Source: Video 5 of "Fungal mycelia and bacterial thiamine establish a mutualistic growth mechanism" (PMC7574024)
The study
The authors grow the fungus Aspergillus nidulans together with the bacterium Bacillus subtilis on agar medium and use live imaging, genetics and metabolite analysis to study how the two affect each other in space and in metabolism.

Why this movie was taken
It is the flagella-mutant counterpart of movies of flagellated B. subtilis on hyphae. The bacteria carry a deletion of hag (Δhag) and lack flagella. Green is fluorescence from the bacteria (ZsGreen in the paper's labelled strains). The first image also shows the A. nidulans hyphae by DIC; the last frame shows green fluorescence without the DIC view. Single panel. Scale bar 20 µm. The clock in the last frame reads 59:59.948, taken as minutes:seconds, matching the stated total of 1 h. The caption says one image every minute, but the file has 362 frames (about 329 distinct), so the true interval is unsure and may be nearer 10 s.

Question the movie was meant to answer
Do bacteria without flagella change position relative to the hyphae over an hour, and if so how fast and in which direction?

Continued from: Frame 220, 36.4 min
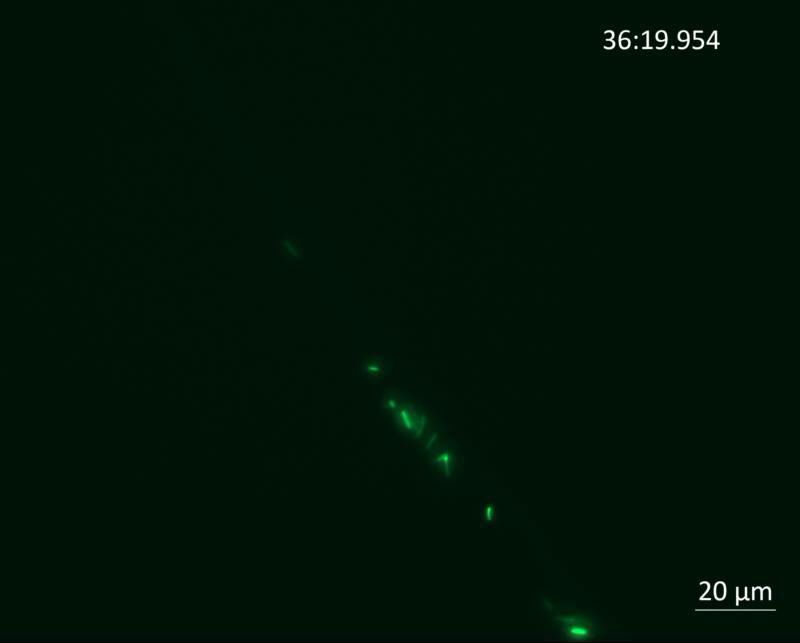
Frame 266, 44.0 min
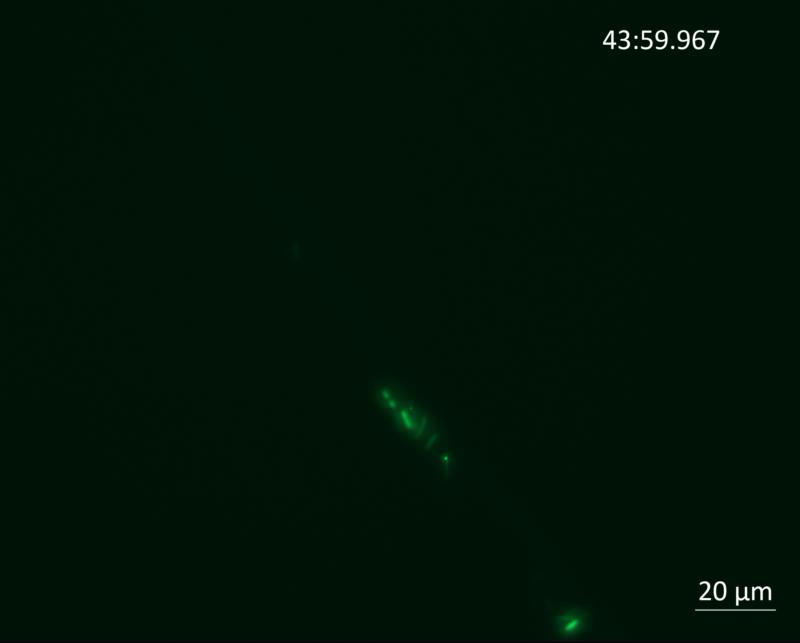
One isolated Δhag rod loses about 90% of its ZsGreen signal within 40 s, the clearest sign so far of sudden leakage. The rod released from the middle pair moves about 4 µm at 38:50 on the clock and about 9 µm more by 39:30. It then stops, and between 39:30 and 40:10 it fades where it lies. It stays narrow and rod-like as it dims, so defocus is unlikely; other cells keep their signal, so shared bleaching cannot explain it. Envelope failure, letting soluble ZsGreen escape, is the best explanation, though no permeability marker was used. The dim ghost creeps a few micrometres farther downstream after 40:30, so the drift carries it still.

Upstream, the short leader, pinned since about 16:00, turns toward the file's axis by 40:10–40:20. It then moves about 7 µm, mostly by 41:00, to lie almost end to end with the short cell that had passed it. Turning first suggests that its hold loosened before drag carried it on; contact or capillary forces probably stopped it.

The bright rod farthest downstream swings oblique by 42:40. The middle pair's arms have faded around a fixed bright spot, which itself loses about a quarter of its peak signal from 42:00 to 42:30. The distant rod fades gradually without travelling.

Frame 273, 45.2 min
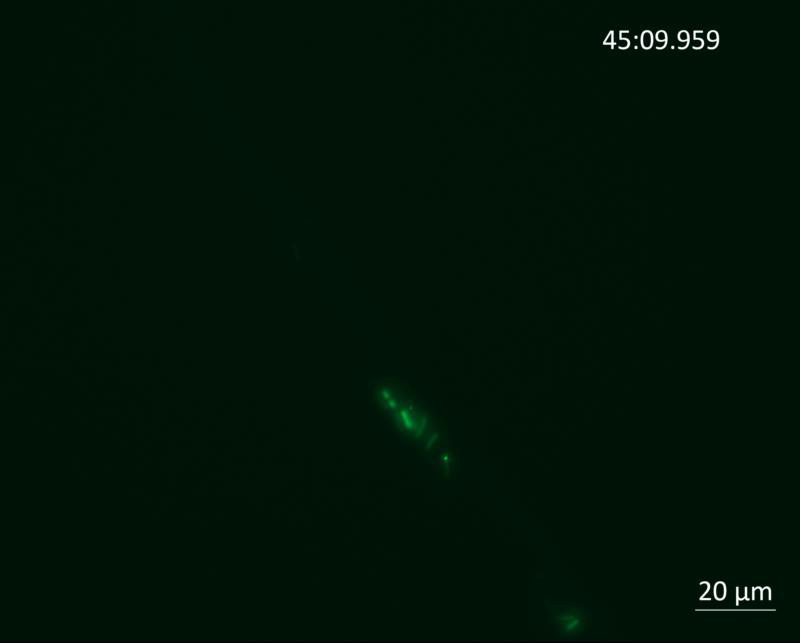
The downstream bright Δhag rod loses much of its ZsGreen signal without going anywhere. It had dimmed slowly over the previous two to three minutes, then its peak signal halves between about 44:20 and 45:00 on the clock, while it keeps its place and oblique angle and one or more dim rods beside it become easier to see as a fan. The main bright rod upstream keeps its brightness to within a few per cent, so bleaching shared by all cells cannot explain so selective a drop. The envelope may have failed, letting soluble ZsGreen leak out, as probably happened in the isolated rod about five minutes earlier. A slight tilt or rise out of focus, or the loss of an overlapping cell, would look similar in this crowded group. A second fast loss also makes leakage a more credible reason for the middle pair's fading arms, though bleaching is not excluded there.

The upstream group holds its positions, apart from a dim curved rod that appears to straighten slightly. No cell visibly drifts, so the trapped cells remain pinned.

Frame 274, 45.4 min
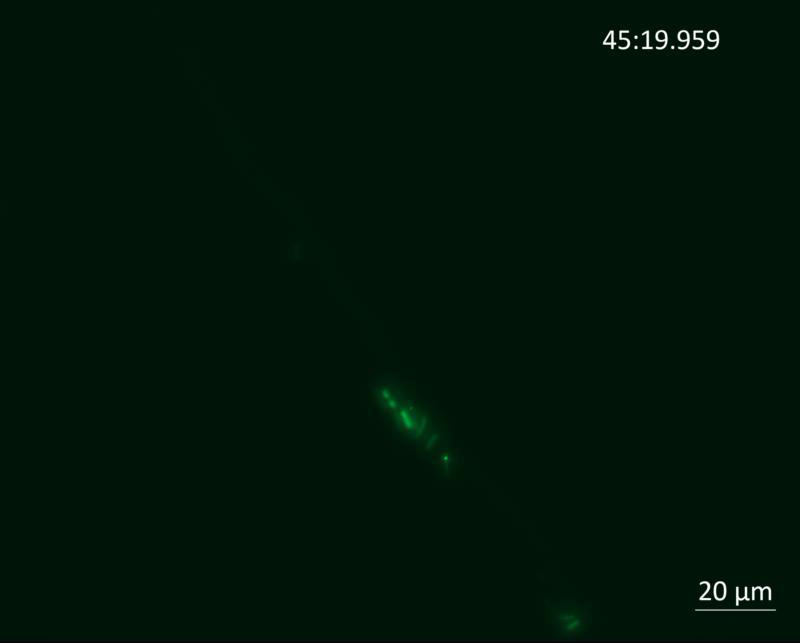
The Δhag cells stay where they were over these 10 s. The upstream group, the fixed bright spot of the middle pair and the oblique downstream rods all keep their positions and angles, so the trap still holds. The downstream rod shows no further clear loss of ZsGreen, which leaves leakage, tilt and defocus all open.

The distant dim rod is again just visible in its old place, supporting the view that it faded without being carried off. The hypha's faint fluorescent band also becomes easier to see, running alongside this rod and both groups. Its course matches the hypha in the DIC view, so it is probably weak autofluorescence or scattered light from the hypha, clearer here because the whole background is refreshed by video compression rather than because any signal rose. The hypha has therefore not shifted, and the trapped cells still lie on or just beside one flank, with the dim rod a few micrometres from the axis, possibly within the hypha's liquid film.

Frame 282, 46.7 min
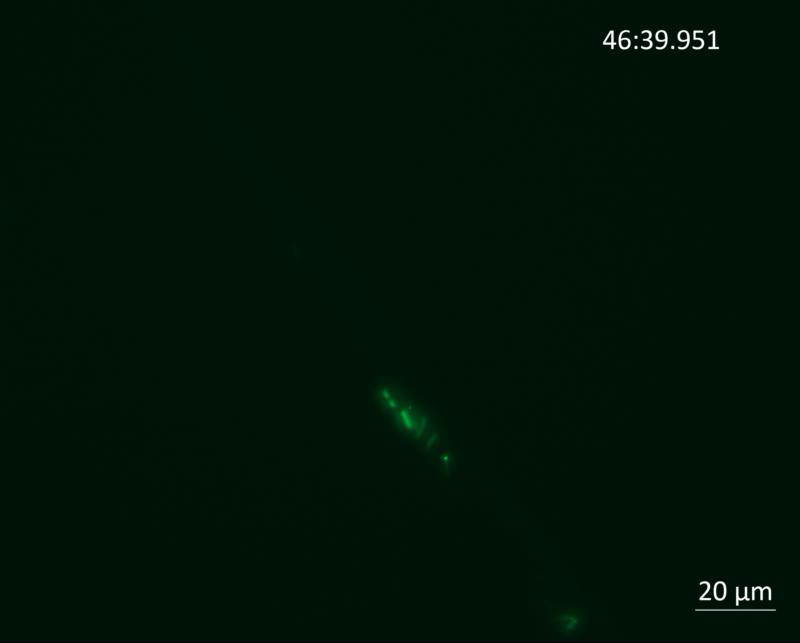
The trapped Δhag cells remain pinned: over these 80 s the upstream group and the fixed bright spot of the middle pair keep their positions and angles. A free rod would typically diffuse several micrometres in that time and, at the earlier drift speeds, could be carried tens of micrometres, so these cells must be held by the hypha, the agar or one another. No new cell drifts past to report whether the liquid film is still flowing, so the stillness cannot show that flow has stopped.

Only the downstream group changes. Its rods settle into a more even V, shifting by no more than about a micrometre, while the brighter arm fades slowly closer to its neighbour's level after its steep drop. A long tail of this kind fits the last protein leaking from a damaged cell, but tilting or a loss of overlap would fit the small rearrangement equally well. The distant dim rod fades in place, as does the faint hyphal band, so neither loss indicates departure.

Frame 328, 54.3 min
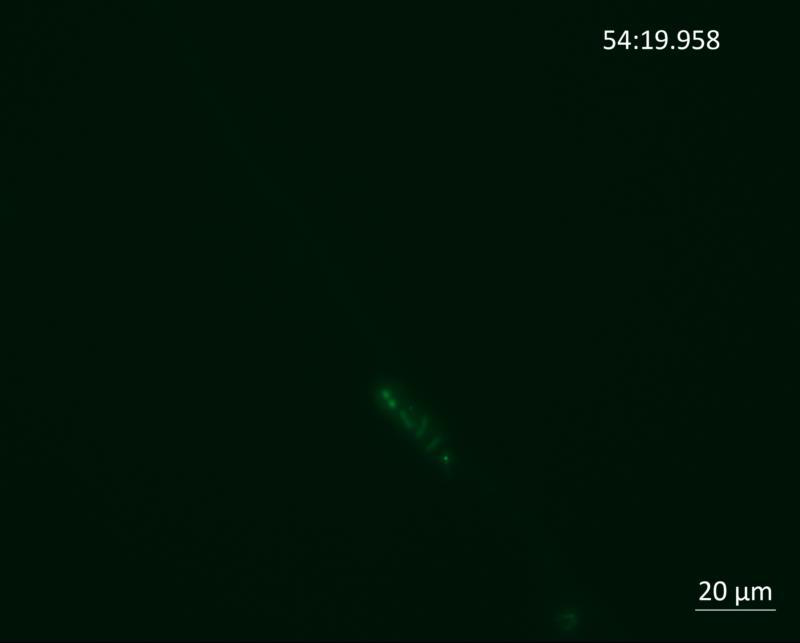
The main bright Δhag rod loses most of its ZsGreen signal while staying in place. It remains the brightest cell until about 49:10 on the clock, loses half its peak signal by about 51:50 and then levels off near its dim neighbours, still as a recognisable rod. The two short cells just upstream lose only about a fifth to a quarter, so uniform bleaching cannot explain it. The downstream V fades further too. Staggered losses in separate anchored cells, with outlines left behind, support envelope failure and ZsGreen leakage, perhaps through light damage followed by autolysin activity. This loss takes about three minutes, slower than the isolated rod's 40 s, so a smaller breach is possible. Tilt, defocus or departure of an overlapping cell remains possible, and nothing here tests viability.

Transport is essentially absent: the short cells and the fixed bright spot hold for nearly 8 min, and the dim rods only pivot or shift by about a micrometre. No newcomer is visible upstream. The drift may have stalled or run out of free cells, but any very dim cells would now be missed.

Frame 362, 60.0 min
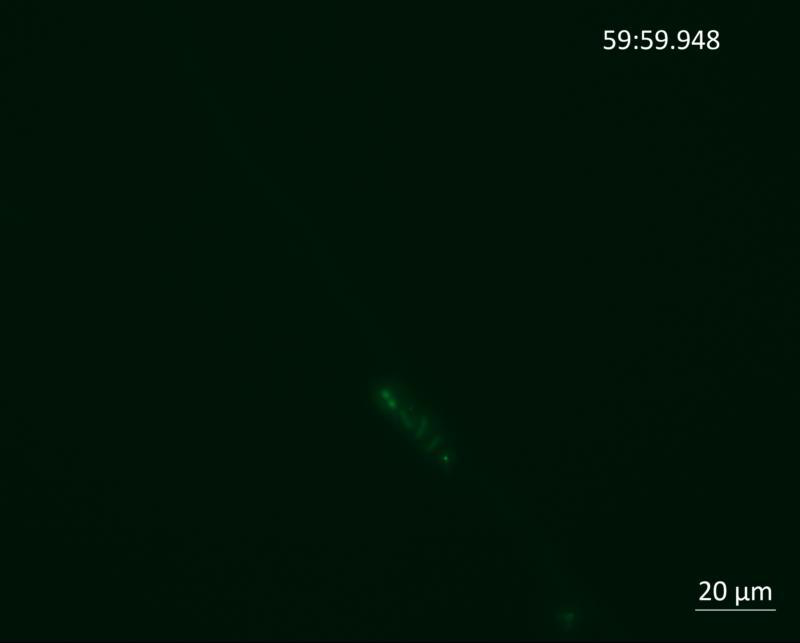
The Δhag cells end the hour pinned. For nearly 6 min the two short cells, the dim rods behind them and the fixed bright spot keep their places and angles to within a micrometre, and no new cell appears upstream. Most fade slightly together, which fits gradual bleaching better than another abrupt leak. The downstream V blurs into a small patch without travelling, so tilt or defocus is likely. This final arrangement, not the starting one, is what the opening DIC view shows, so that picture places the trapped cells just outside one flank of the hypha.

Across the movie, cells without flagella did change position, but only in bouts: roughly 0.6–2 µm/s while moving, with net travel always toward the downstream end of the file, and mostly before about 40 min. Shared direction, long pauses and passing of pinned cells point to passive carriage, probably by liquid-film flow along the hypha. The late stillness could mean that the film thinned or stalled, or that free cells ran out. Whether flagella would have allowed faster or upstream travel needs the flagellated movies.

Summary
*Aspergillus* hyphae offer bacteria a surface and probably a thin liquid film to travel in. These *B. subtilis* cells lack the flagellin Hag and cannot swim, yet some moved along the hypha. From the first fluorescence frame they lay in a loose file along one flank, mostly within about 3 µm of the wall. Within 30 s a rod was drifting at about 0.8 µm/s. A chain folded and split by 6:20, and its halves then moved separately. Between about 7 and 29 min, single cells arrived, passed pinned neighbours or docked beside them, and sometimes came loose again, making the anchored group a leaky trap. Shared direction and long pauses suggest passive carriage by film flow, with timing set largely by adhesion or pinning; near 16:30–17:10 several holds failed within a minute, as a flow pulse might cause. The flow itself was never seen. After about 30 min most changes were pivots, small steps or local releases, and transport was nearly absent from about 42 min. ZsGreen signal meanwhile fell unevenly, so late departures and very dim newcomers could be missed.

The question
Yes, some cells without flagella change position over the hour, so the movie answers this. Moving cells averaged roughly 0.6–2 µm/s in bouts, with net travel along the file away from the visible septum. The frames from 0.2–0.5, 7–16 and 20–29 min show this best; the fastest steps, about 20 µm in 10 s, come at 15:00, 20:30–20:50 and 27:10 on the clock. Many cells moved only micrometres, and the 46–60 min frames show almost no travel. The opening DIC view fits the final cell positions, not the starting ones, but the hypha's faint fluorescent band stays on its DIC outline, so distances to the wall are usable. The main hypha's tip is outside the field; a neighbouring tip points the way the cells drift, so tipward travel is plausible but unproven. In the companion recording of flagellated cells on another hypha (Video 2), cells travel at roughly 10–40 µm/s, in both directions and with reversals. Flagella therefore probably add speed and choice of direction, although that recording lasts only 30 s.

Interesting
First, drift is one-way while neighbours stay still, which argues against stage drift. Flow carries non-motile bacteria in artificial films (PMC9476585), and pulsing films move bacteria along *Pythium* hyphae (PMC13637486); evaporation, tilt or fungal water uptake might drive it here. I am confident of the direction but not the cause. Inert beads beside growing and killed hyphae, with humidity and tilt controlled, would test it.

Second, cells lose ZsGreen at different times while staying in place. An isolated rod loses about 90% in 40 s from 39:30 with its outline still sharp, the downstream rod fades steeply near 44:30, and the main rod dims from about 49 to 53 min. Envelope failure with leakage, perhaps from light damage, is likely for the isolated rod and plausible for the crowded ones, where defocus, tilt or overlap could mimic it. Z-stacks with propidium iodide, lower light doses and bacteria without the fungus would separate these.

Third, cells show no obvious growth: the upper dim rod, followed alone for 16 min, does not lengthen (about 3.8 to 3.4 µm, within blur), and the dim rods pinned in the group look no longer at 60 than at 20 min. They may be starved, stressed or damaged by light; confidence is moderate for the isolated rod and low for the group. Membrane-dye length measurements with added nutrients and less light would test this.

